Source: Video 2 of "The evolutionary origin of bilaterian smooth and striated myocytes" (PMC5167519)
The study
The authors characterise the muscle cells of the marine annelid Platynereis dumerilii (gene expression, ultrastructure, contraction and nervous control) and compare them with those of other animals to ask how muscle cell types evolved.

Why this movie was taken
It is part of the measurements of muscle contraction speed, in which fibre length before and after a contraction is compared with the time taken. This one is for visceral (gut) muscle; a companion movie is for somatic (body) muscle. A living larva 6 days after fertilisation, with no drug treatment mentioned, was stained with the vital membrane dye FM-464FX (red) and mounted in 3% low-melting-point agarose between a slide and a cover slip. The dye labels membranes in general, not muscle alone, and does not report calcium. Single panel, confocal red fluorescence, ventral view, anterior up. At this age the gut has a foregut, midgut and hindgut; no structure is labelled in the frames. Frames are 1.29 s apart, 51 frames, about 65 s in all. No scale bar or clock is shown.

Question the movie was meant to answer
Do the gut and its wall change shape during the recording, where, and how quickly?

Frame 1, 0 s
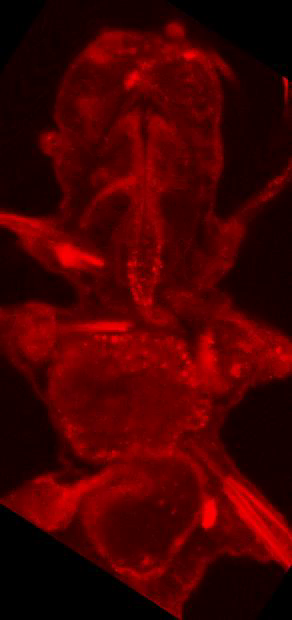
The gut of this young worm is a tube of epithelium wrapped in thin visceral muscle. In the midline, a narrow cleft bounded by membrane-rich walls is probably the foregut, tapering backward toward a broad chamber, probably midgut, whose margin is studded with bright puncta. Those may be vesicles, endocytosed dye or remaining yolk and lipid: in other work, large yolky cells still fill the gut cavity at 5 days and a cellular lining forms by 7 days (PMC5996498). A rounder, dark-centred compartment follows. It could be posterior midgut or hindgut; the 6-day hindgut is described as short and narrow (PMC4307165), so its breadth leans slightly toward midgut. Parapodia with stiff chaetae flank the trunk.

In Platynereis, other work shows that midgut and hindgut muscle is smooth, whereas foregut and body-wall muscle is striated. Circular fibres narrow the tube and longitudinal fibres shorten it; coordinated in sequence, they produce peristalsis. Gut neurons can modulate it, as shown for the peptide MIP, which increases peristalsis in worms of this age (PMC4307165). The movie tests how fast the visceral wall shortens. FM-464FX outlines membranes, so contraction must be read from wall displacement, and body movements could mimic it by carrying the gut along.

At the start, the broad chamber is wide, with a gently scalloped, indented edge on one flank, and the posterior compartment is rounded. That suggests neither is strongly constricted, but a single frame cannot separate relaxation from a contraction under way.

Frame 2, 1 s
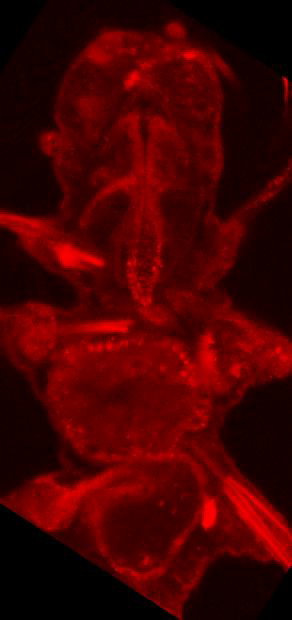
The gut wall is moving on its own, within about a second. The midgut's anterior margin, on the flank beneath the inward-pointing chaeta, draws backward with its row of puncta, opening a gap from that chaeta. The chaetae, parapodia and head hold still, so the body is not simply carrying the gut along. The posterior margin also shifts slightly backward and flattens while the width barely changes, which fits local pulling or a small backward displacement better than a circular squeeze of the whole chamber.

Behind it, the rounder compartment's wall moves inward on the same flank, perhaps through local circular-muscle shortening. Just behind the foregut, a curved band becomes a compact knob, so the foregut–midgut junction is probably moving too. Visceral muscle is the likely motor, but passive displacement by neighbouring segments remains possible. Some puncta inside the anterior midgut vanish, probably because the wall moved through the focal plane. One interval cannot establish a travelling wave.

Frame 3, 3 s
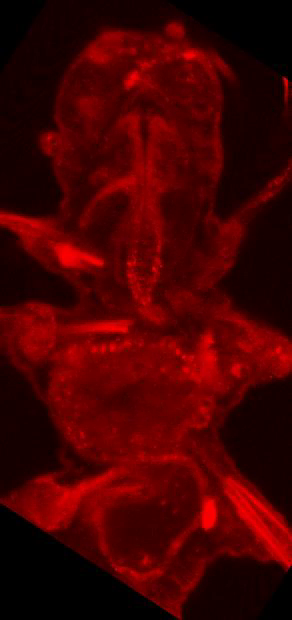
The gut wall keeps deforming while the head, foregut and chaetae stay put, which strengthens the case for local visceral movement over whole-body movement. In the rounder posterior compartment, the wall on the flank of the inward-pointing chaeta bends further inward, and its anterior corner thickens and crowds the dark lumen. This continues the inward movement of the previous interval, as expected if smooth circular fibres there are shortening over a few seconds.

The midgut changes less. Its wall on that same flank edges toward the midline and its posterior corner rounds off, while puncta on the opposite flank shift slightly forward and outward around the notch. Its contents are probably being pushed across rather than squeezed evenly, although tilt of the wall through the focal plane could contribute. The anterior margin has almost stopped retreating, so its earlier jump was brief. No travelling wave is evident yet.

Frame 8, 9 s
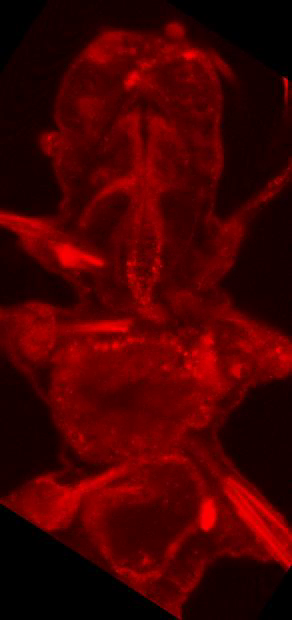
The flank wall of the posterior compartment, which had been bending inward, now partly reverses. Its outer face swings back outward, mostly within the first second or so, but its inner face stays where it was, so the wall looks broader and the dark lumen remains slightly narrower on that side than at the start. If the muscle had simply relaxed, both faces should have returned together. The wall may stay thickened because circular fibres there are still shortened, or the focal plane may now cut a sloping wall obliquely. Membrane dye alone cannot tell these apart, so the inward bend cannot yet be called a finished twitch.

The midgut keeps nearly the same outline. Its anterior row of puncta shifts slightly forward, partly undoing the earlier retreat, while a dark central cleft, probably the lumen, becomes clearer. Rearranging gut cells or a small focal shift could explain that without true widening. The head, foregut and chaetae remain still, so the motion is still local to the gut, with no wave passing between compartments.

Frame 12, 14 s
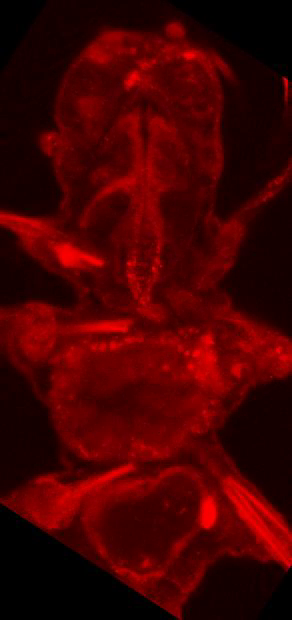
After a brief rest and a small shift along the midgut's front puncta at about 12 s, the gut moves abruptly at the boundary between its two chambers, mostly within the last 1.3 s interval. The anterior wall of the posterior compartment draws backward by about one-tenth of the compartment's length and becomes a thin, continuous edge, while its lumen widens on both flanks, by up to about one-eighth toward the rear. The flank wall that bent inward in the first seconds therefore regains its place only now. The midgut's posterior margin becomes sharper and rounder at its corners, and a dark gap separates walls that had seemed pressed together.

Shortening with widening fits longitudinal fibres of the posterior compartment contracting better than circular fibres squeezing it, although circular fibres could still be narrowing the junction itself. The neighbouring chaeta also sharpens along its length, so some of the change probably comes from tissue moving through the focal plane, and the gap cannot be read directly as fibre shortening. Small particles become clearer in the posterior lumen, probably contents shifted into view.

The midgut's flank notch smooths in the same interval, yet the head and foregut hold still. The chambers change together at this sampling rate, so no direction of travel can be resolved.

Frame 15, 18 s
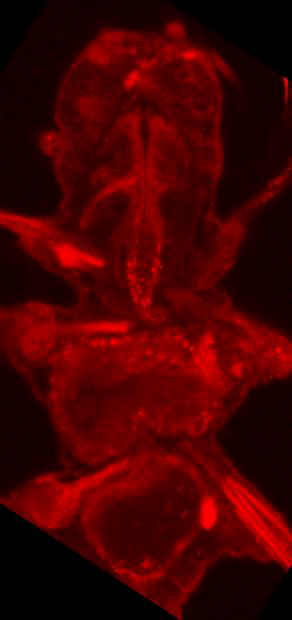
The midgut now folds inward at its rear in one quick step. In the first interval, the posterior compartment's anterior wall springs most of the way back from its retreat, and a small pucker with clustered puncta then forms in the midgut's posterior margin near the midline. At about 17 s the knob of tissue at the foregut–midgut junction also rounds up and edges backward, where a sphincter is known in worms of this age (PMC4307165). In the last 1.3 s, the pucker deepens into a cleft, and the margin on the flank opposite the inward-pointing chaeta is drawn forward by roughly a sixth of the chamber's length. The other posterior corner stays back, or bulges slightly.

Such an uneven indentation is probably local shortening of smooth fibres on one side, with contents displaced toward the uncontracted corner. The posterior compartment rounds up, so it could instead be pushing the midgut. New puncta inside the anterior midgut suggest that its wall also tilted into focus. The head and chaetae barely move, so this remains gut motion. Pucker before cleft gives an order of events at one site, but not yet a travelling wave.

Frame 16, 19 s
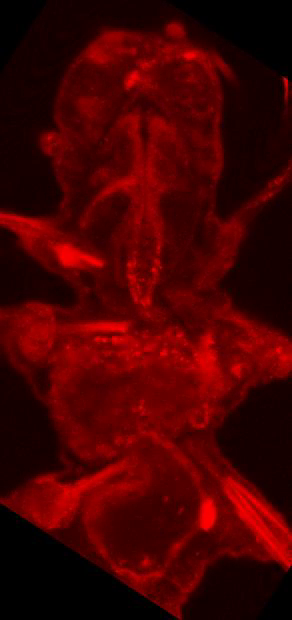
The two chambers now close up against each other, as the posterior compartment drives its front end into the cleft at the rear of the midgut. Within one interval its rounded anterior wall moves forward and becomes a blunt peak near the midline, closing most of the dark gap there, while its rear wall stays in place. The compartment therefore lengthens forward rather than sliding as a whole. On the flank of the inward-pointing chaeta, its anterior wall also thickens and crowds the lumen, as circular fibres squeezing that end would do. Shortening of longitudinal fibres in the midgut, pulling its neighbour forward, would look similar.

The midgut's cleft persists and its anterior puncta crowd into a deeper band, probably because its wall is compressed or folded, although some puncta may have moved into focus. The head, foregut and chaetae hold still. The midgut indented before this peak formed, but the posterior compartment's front had already moved at 14 s, so the order of events gives no clear backward spread, and contact between the chambers could couple them passively.

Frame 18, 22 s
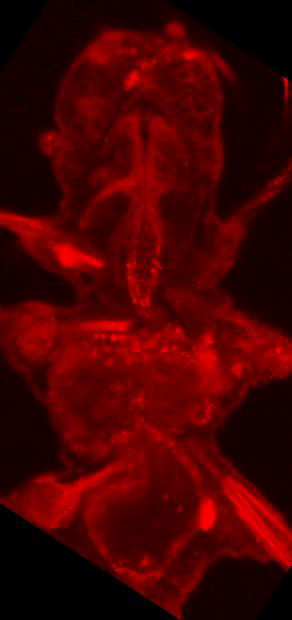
The posterior compartment keeps pushing into the midgut's cleft, but more slowly. Over two intervals its blunt front narrows into a point at the midline and advances a little further, while its rear and flank walls and the particles in its lumen stay almost where they were. A strong squeeze of the whole compartment should have displaced those particles, so the force is probably local: either circular fibres narrowing the front end, or midgut longitudinal fibres drawing the junction forward. The midgut's midline puncta also edge forward just ahead of the point, as expected if the two walls are mechanically coupled.

The midgut holds its indented shape, with both rear corners nearly fixed, so the contraction appears sustained rather than relaxing like the earlier brief twitch. The foregut's rear tip becomes blunter and its paired walls clearer. That may be slight muscle movement, but a small focal shift would look similar. No travelling wave can be traced.

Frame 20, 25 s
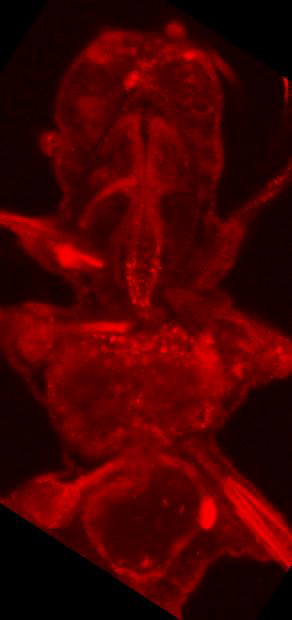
The posterior compartment releases its forward push after holding it for roughly five seconds. It stays nearly still for the first interval. Within the next 1.3 s, its pointed front withdraws and becomes a rounded wall, shortening the lumen at the front but broadening it on the flank where the anterior wall had thickened. The rear wall holds and the luminal particles barely shift, so this is a local change of shape. Relaxing circular fibres at the front end would explain it, although a constriction pinching off the neck between the chambers could also replace the dark funnel with the tissue now seen there.

The midgut keeps its cleft as an arched margin even after the lumen's front has pulled back. That weakens the idea that the posterior compartment was pushing it in, and favours shortening in the midgut wall or junction itself. The midgut also bulges slightly outward on the inward-pointing chaeta's flank, perhaps from displaced contents. Head and foregut stay still.

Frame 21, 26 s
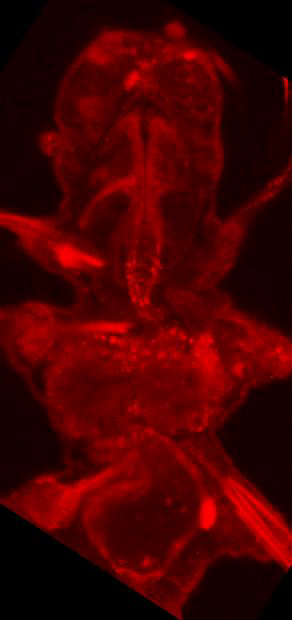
The posterior compartment reverses its release almost at once. Within this single 1.3 s interval its rounded front again becomes a peak reaching the midgut's rear near the midline, and the lumen reopens forward into it. Its wall on the inward-pointing chaeta's flank thickens inward again, while the rear wall and luminal particles stay nearly in place. The same part of the wall is therefore reshaped a second time, probably by renewed local shortening of circular fibres, although a relaxing neck that reopens the funnel would look similar.

The midgut changes too: its rear corner on that flank, which had stayed back, draws forward, so the deep arch flattens into a nearly straight margin. This chamber shortening favours longitudinal fibres pulling the junction forward, but pressure from behind could contribute. The head and chaetae remain still. Two forward movements about seven seconds apart hint at repeated activity but do not establish a rhythm, and both chambers change too closely together to show a travelling wave.

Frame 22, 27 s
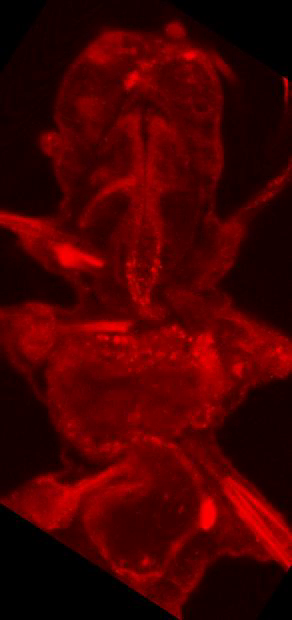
The midgut lengthens again at its rear, mostly at the midline and on the inward-pointing chaeta's flank, so its last shortening lasted only about one interval. The midline puncta and the front of the posterior compartment move backward together, and that peak becomes a broader arch. The midgut's anterior puncta and opposite rear corner stay nearly fixed, so the chamber is stretching locally rather than sliding. Relaxing longitudinal fibres would probably allow this, although contents pushed into the corner could also distend it.

On the chaeta's flank, the midgut wall reappears as a rounded, puncta-studded corner with a dark gap behind it. Some of its puncta were already faintly present there in the previous frame, so the flattening I described at 26 s was probably partly wall leaving the focal plane. The posterior compartment's thickened flank persists, so the two chambers do not relax together throughout. Head and chaetae hold still, and no travelling wave is evident.

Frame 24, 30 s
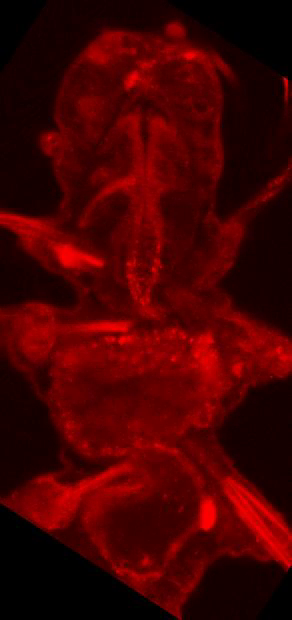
The midgut keeps lengthening at its rear, now more slowly and evenly, as a wall easing out of contraction would. Over both intervals its midline margin, together with the posterior compartment's front, moves back by about one-twentieth of the chamber's length. The corner on the inward-pointing chaeta's flank retreats less, so the arch between them flattens. Because that corner does not draw forward again, this extension has outlasted the one-interval reversals seen just before.

The anterior border stays nearly fixed while the deeper band of puncta behind it thins and spreads. This reverses the crowding at 19 s and suggests that the folded wall is unfolding, though some puncta may have left the focal plane. The chaeta-side flank also draws in slightly. Relaxing longitudinal fibres probably explain the lengthening, but mild circular shortening could add to it by narrowing the chamber.

The posterior compartment's rear wall, luminal particles and thickened flank barely change, so its front is probably being carried back by the midgut. No travelling wave is evident.

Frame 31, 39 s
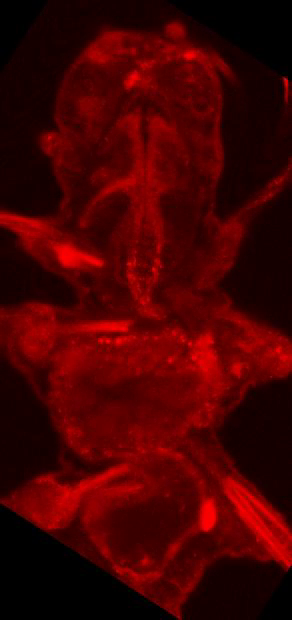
The gut enters its longest quiet stretch so far, and the midgut wall finishes easing out of its contraction. Over about nine seconds, its midline rear margin and the front of the posterior compartment creep back together by only a few hundredths of the chamber's length, flattening the remaining arch. Both rear corners, the flanks and the posterior compartment's rear wall stay almost fixed. This gradual drift, compared with earlier steps completed within 1.3 s, probably reflects residual relaxation of smooth fibres or passive elastic recoil.

The central dark cleft, probably the lumen, becomes clearer and the anterior puncta resolve into separate spots, while some particles in the posterior lumen fade. With the outline so stable, slight focal drift explains these changes at least as well as movement of contents.

No renewed shortening interrupts the rest, so the two forward movements about seven seconds apart did not continue as a regular rhythm. Activity so far looks more like irregular local bouts than a steady peristaltic wave.

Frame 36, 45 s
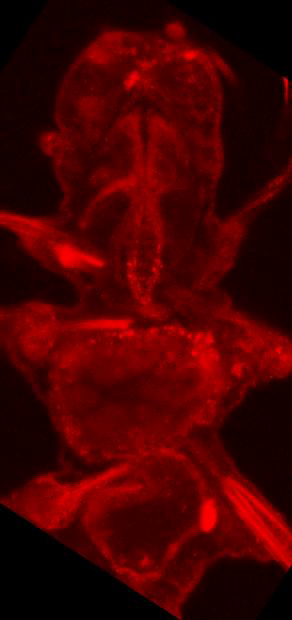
The midgut's quiet spell ends at its front, the end that had stayed nearly fixed while the rear contracted and relaxed. The gut rests for about four seconds. Over the last two intervals, the anterior wall then moves forward with its row of puncta by roughly one-twentieth of the chamber's length, narrowing the gap to the inward-pointing chaeta.

The rear margin, both rear corners and the posterior compartment nearly hold still, so the chamber lengthens at the front rather than sliding. Longitudinal fibres relaxing there could allow this, but muscle at the foregut–midgut junction could instead be pulling the wall forward. The knob of tissue at that junction edges forward while the foregut itself stays put, which fits such a pull.

The chaeta thins and moves forward by about a third as much as the wall, and a deeper punctum fades, so parapodial movement or tissue crossing the focal plane contributes. With several seconds of rest separating the rear and front movements, this looks like another local event, not a continuous peristaltic wave.

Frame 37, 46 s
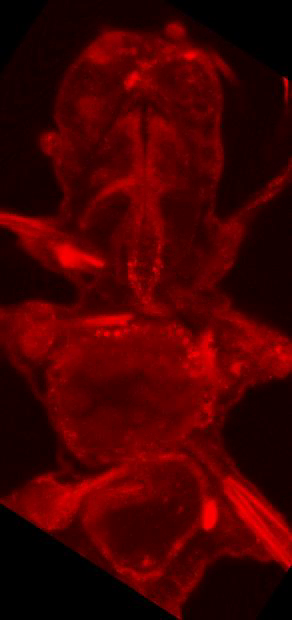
The midgut now changes shape at both ends at once, all within this 1.3 s interval. Its anterior corner opposite the inward-pointing chaeta retracts: crowded puncta give way to a row sloping inward and backward by up to about one-tenth of the chamber's length, and a dark gap opens in front of it. In the same interval the rear margin near the midline, with the posterior compartment's front, moves back by about one-twentieth of that length, and the flank beside the chaeta bulges slightly outward. Smooth circular and longitudinal fibres shortening at the corner, with displaced contents distending the rest of the chamber, would probably produce this.

Tissue outside the gut moves too. The chaeta and the knob at the foregut–midgut junction jump forward by about one-thirtieth of the chamber's length, continuing the drift at 45 s, while the head and most of the foregut hold. Parapodial or body-wall muscle, or the sphincter known at this junction (PMC4307165), could therefore be pulling on the midgut's front, and the gut's own contraction cannot be isolated here.

Near the chaeta, the anterior wall does not retreat. Some puncta change so abruptly that wall entering or leaving focus probably exaggerates the motion. Front and rear move together, so no wave is resolved.

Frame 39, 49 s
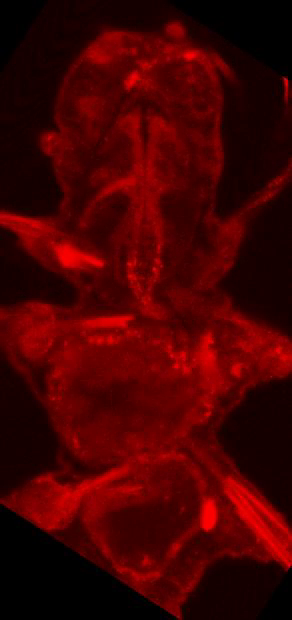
The contraction at the front of the midgut now reaches across its full width. The corner opposite the inward-pointing chaeta makes most of its further retreat in the first 1.3 s, with its leading puncta moving back by roughly one-tenth of the chamber's length. They then slow and form a cluster sloping toward the midline. On the chaeta's flank, where the wall had not retreated at 46 s, the punctate row now moves back over both intervals by about one-twentieth of the chamber's length, reopening the gap closed at 45 s. The chaeta and the foregut–midgut junction also ease backward, but by much less, so most of this retreat belongs to the gut wall.

Smooth longitudinal fibres probably shorten at the corner first and then across the front, although the corner could simply be pulling its neighbour. The dark central cleft broadens and shifts backward, as displaced contents would do, while its folded edges blur, so a focal change may contribute.

The chamber's rear margin and the posterior compartment barely move. The activity has spread sideways along the front, but not as a backward-travelling wave.

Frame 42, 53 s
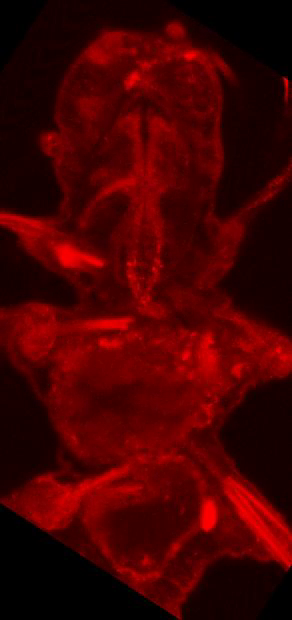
The front of the midgut stays retracted, but it hardly contracts further. On the inward-pointing chaeta's flank, the punctate row creeps backward by a few hundredths of the chamber's length, and the chaeta and the foregut–midgut junction drift back by nearly as much. Most of this creep is therefore displaced tissue settling after the jump at 46 s, not deeper shortening of smooth fibres. The row also shrinks from about four spots into a compact cluster nearer the midline. Circular fibres shortening there could gather the wall, although the outermost spots may have left the focal plane.

The opposite corner stays retracted, but its cluster shifts back and forth between frames and loosens in the last interval. Wall crossing focus explains this as well as early relaxation.

Farther back on that flank, the punctate wall rounds into a small outward lobe, starting in the first interval and clearest at the end. Contents displaced by the front contraction could be stretching a slack stretch of wall, or a fold is coming into view. The rear margin and posterior compartment still hold, so nothing has yet travelled the length of the gut.

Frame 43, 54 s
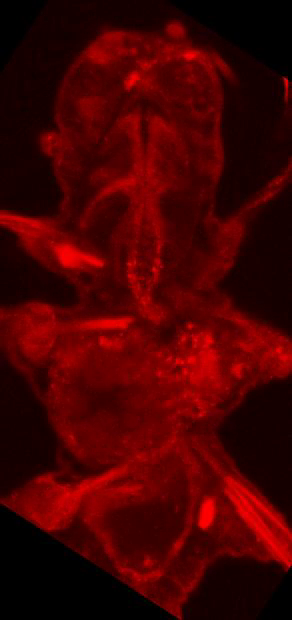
The contraction now takes in the whole midgut flank opposite the inward-pointing chaeta and reaches the posterior compartment, all within 1.3 s. The small lobe on that flank moves toward the midline by somewhat under a tenth of the chamber's width, and the rear corner behind it is drawn inward and forward, slanting the rear margin. The posterior compartment's wall on the same side also swings inward by about one-eighth of its width, while its front rises into a peak against that corner. Smooth circular fibres shortening along this side, with longitudinal fibres pulling the corner forward, would probably produce this.

The dark central cleft shifts toward the chaeta's flank, whose wall holds, as displaced contents would do. More puncta appear beside the anterior cluster, so wall is also crossing the focal plane.

The front contracted seconds earlier, making this the best hint yet of backward spread. However, midgut flank and posterior compartment move together here, so passive coupling remains possible.

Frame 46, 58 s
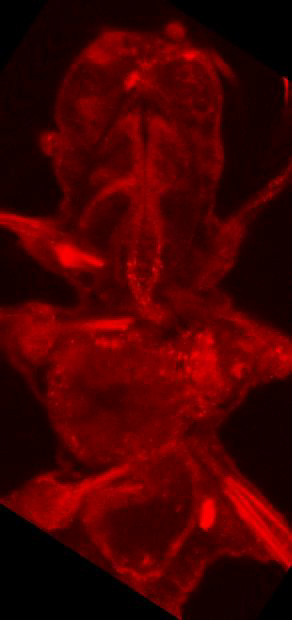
The strong flank contraction is held for about two and a half seconds, and eases mainly at the end of the interval. In the first 1.3 s, the posterior compartment's wall opposite the inward-pointing chaeta draws in slightly further and its front stays peaked against the midgut's rear corner. The wall starts to give in the next interval. In the last, it swings back outward by about half of its earlier displacement and the peak broadens into a rounded shoulder, while the rear wall holds. Meanwhile the midgut's flank beside the chaeta bulges slightly outward, as contents displaced from the squeezed side would do. A held squeeze followed by release suits smooth circular fibres relaxing, with recoil of stretched wall helping.

The midgut's front corner on the squeezed flank loosens in that same last interval: its sloping punctate cluster spreads into more nearly a transverse row. Longitudinal fibres there may be relaxing, though the puncta change enough for focus to contribute.

The chaeta-side front row and the head barely move. Midgut corner and posterior compartment begin to let go together, so the release, like the squeeze, shows no direction of travel.

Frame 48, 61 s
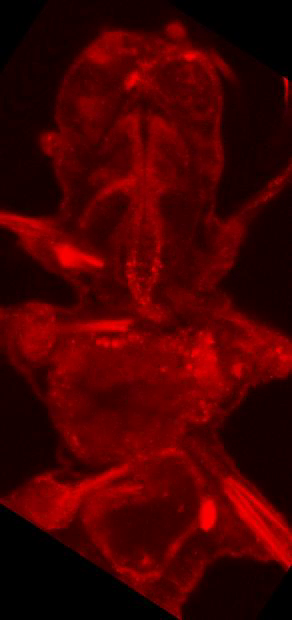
The midgut flank that squeezed at 54 s now lets go along its whole length, mostly within the first 1.3 s; the second interval brings only slower settling. Opposite the inward-pointing chaeta, the front corner's sloping punctate row comes forward, narrowing the dark gap ahead of it, while the rear margin near that corner moves back by roughly one-twentieth of the chamber's length over both intervals. Lengthening at both ends fits relaxing longitudinal fibres better than the chamber sliding. The flank lobe also shifts slightly outward and backward, as it would if circular fibres slackened.

The posterior compartment relaxes with it: its shoulder drops into a flatter, sharper front edge, and its wall on that flank swings out toward the nearby chaeta tip, broadening the lumen back to nearly its width before the squeeze. Recoil or returning contents could help, and the sharper edge suggests some focal change.

On the other side, the inward-pointing chaeta eases back toward its resting place, but the punctate row beside it and the head barely move. Both chambers release together, so again no travelling wave is resolved.

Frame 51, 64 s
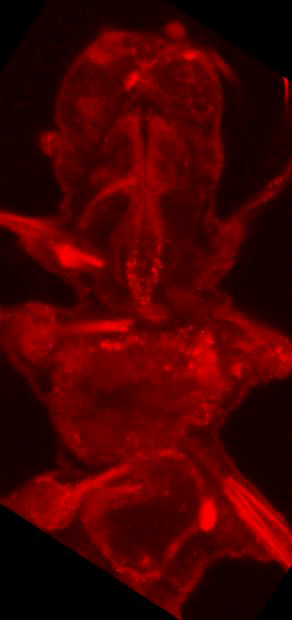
The midgut settles toward rest, with only small adjustments at its front and along one flank. On the inward-pointing chaeta's flank, the punctate row moves back by about two hundredths of the chamber's length, mostly in the first 1.3 s, and then holds. In the same interval a short stretch of that flank's wall draws inward by a few hundredths of the chamber's width, undoing its earlier bulge there, while puncta along it fade, so focus may contribute. Near the opposite front corner, puncta edge forward and outward, continuing the release seen at 61 s. Weak shortening on one side while fibres relax on the other could produce this, but passive rebalancing of contents as they return would look similar. The dark central cleft extends toward the relaxing flank, which fits such a return, though its faint edges are sensitive to focus.

The midgut's rear margin, the posterior compartment and the head stay nearly fixed, so the release has lasted and no new squeeze follows. Over the recording, the gut wall has shown brief, local and irregular movements, many largely complete within one or two intervals. Those fast steps are at the sampling limit, and no travelling wave has been resolved.

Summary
The gut is an epithelial tube wrapped in visceral muscle, smooth around the midgut and hindgut according to other work. Circular fibres narrow it and longitudinal fibres shorten it. Here the midgut and the compartment behind it (posterior midgut or hindgut) changed shape in short bouts, while the head and most chaetae stayed nearly still.

Small movements came first (1–9 s), followed by a step at the junction of the chambers (14 s), when the posterior compartment shortened and widened. The midgut's rear indented at 18 s, and the posterior compartment's front peaked into it at 19–22 s. That front withdrew by 25 s, peaked again at 26 s, then moved back as the midgut lengthened (27–39 s). After a rest, the midgut's front moved forward (45 s). At 46 s one front corner retracted while the rear margin moved back, and the neighbouring chaeta and foregut–midgut junction jumped forward, to return over about 15 s. The retraction spread across the front by 49 s. One flank and the posterior compartment drew in together at 54 s, held for about 2.5 s and released by 61 s. Muscle shortening and relaxation probably drove this, with contents and recoil contributing.

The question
Partly answered. The gut wall clearly changes shape: at the junction of the chambers and the midgut's rear (14–27 s), at both ends of the midgut and then its front (45–53 s), and along one flank of both chambers (54–61 s). The head is stationary throughout, so whole-body movement is an unlikely cause, but at 45–46 s local parapodial or junction movement contributes. Many steps moved the wall by about one-twentieth to one-sixth of a chamber's length or width within one 1.29 s interval, whereas relaxation at 30–39 s took seconds. The fastest steps are undersampled, so their durations are upper limits. Without a scale bar, resolved fibres or a fixed focal plane, the movie gives no absolute fibre-shortening speed. No travelling wave was resolved: most bouts appear along much of the gut in the same interval, unlike the contractions in the companion movie of a 2-month juvenile, which shift along the gut from frame to frame.

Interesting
1. One flank often moved more than the other (18, 46, 54 s), so contraction may be controlled in sectors rather than whole rings. The asymmetry is fairly certain in this plane; its cause is not. Fast volumetric imaging with a muscle calcium reporter, with and without blocking neurotransmission, would test this.

2. A thickened fold at the posterior compartment's front, on the inward-pointing chaeta's flank, is present for most of the recording but flattens when the compartment rounds up, most clearly at 18 and 25 s, and is back by 27 s. It could be a pleat or valve-like fold that opens as the wall is stretched, or tonic contraction that briefly relaxes. Confidence is low to moderate, because the focal plane also shifts. Longer z-stacks and muscle relaxants would help.

3. The junction of the chambers moved first (14 s), and the midgut's rear and front followed about 4 s later; the next bout, after a rest, began at the front (45 s). Activity may therefore start at either end. Confidence is low, given one animal, 65 s and movement of neighbouring tissue at 45–46 s. Longer recordings with calcium imaging, or local ablation of the wall between the sites, could test for separate contraction sites.

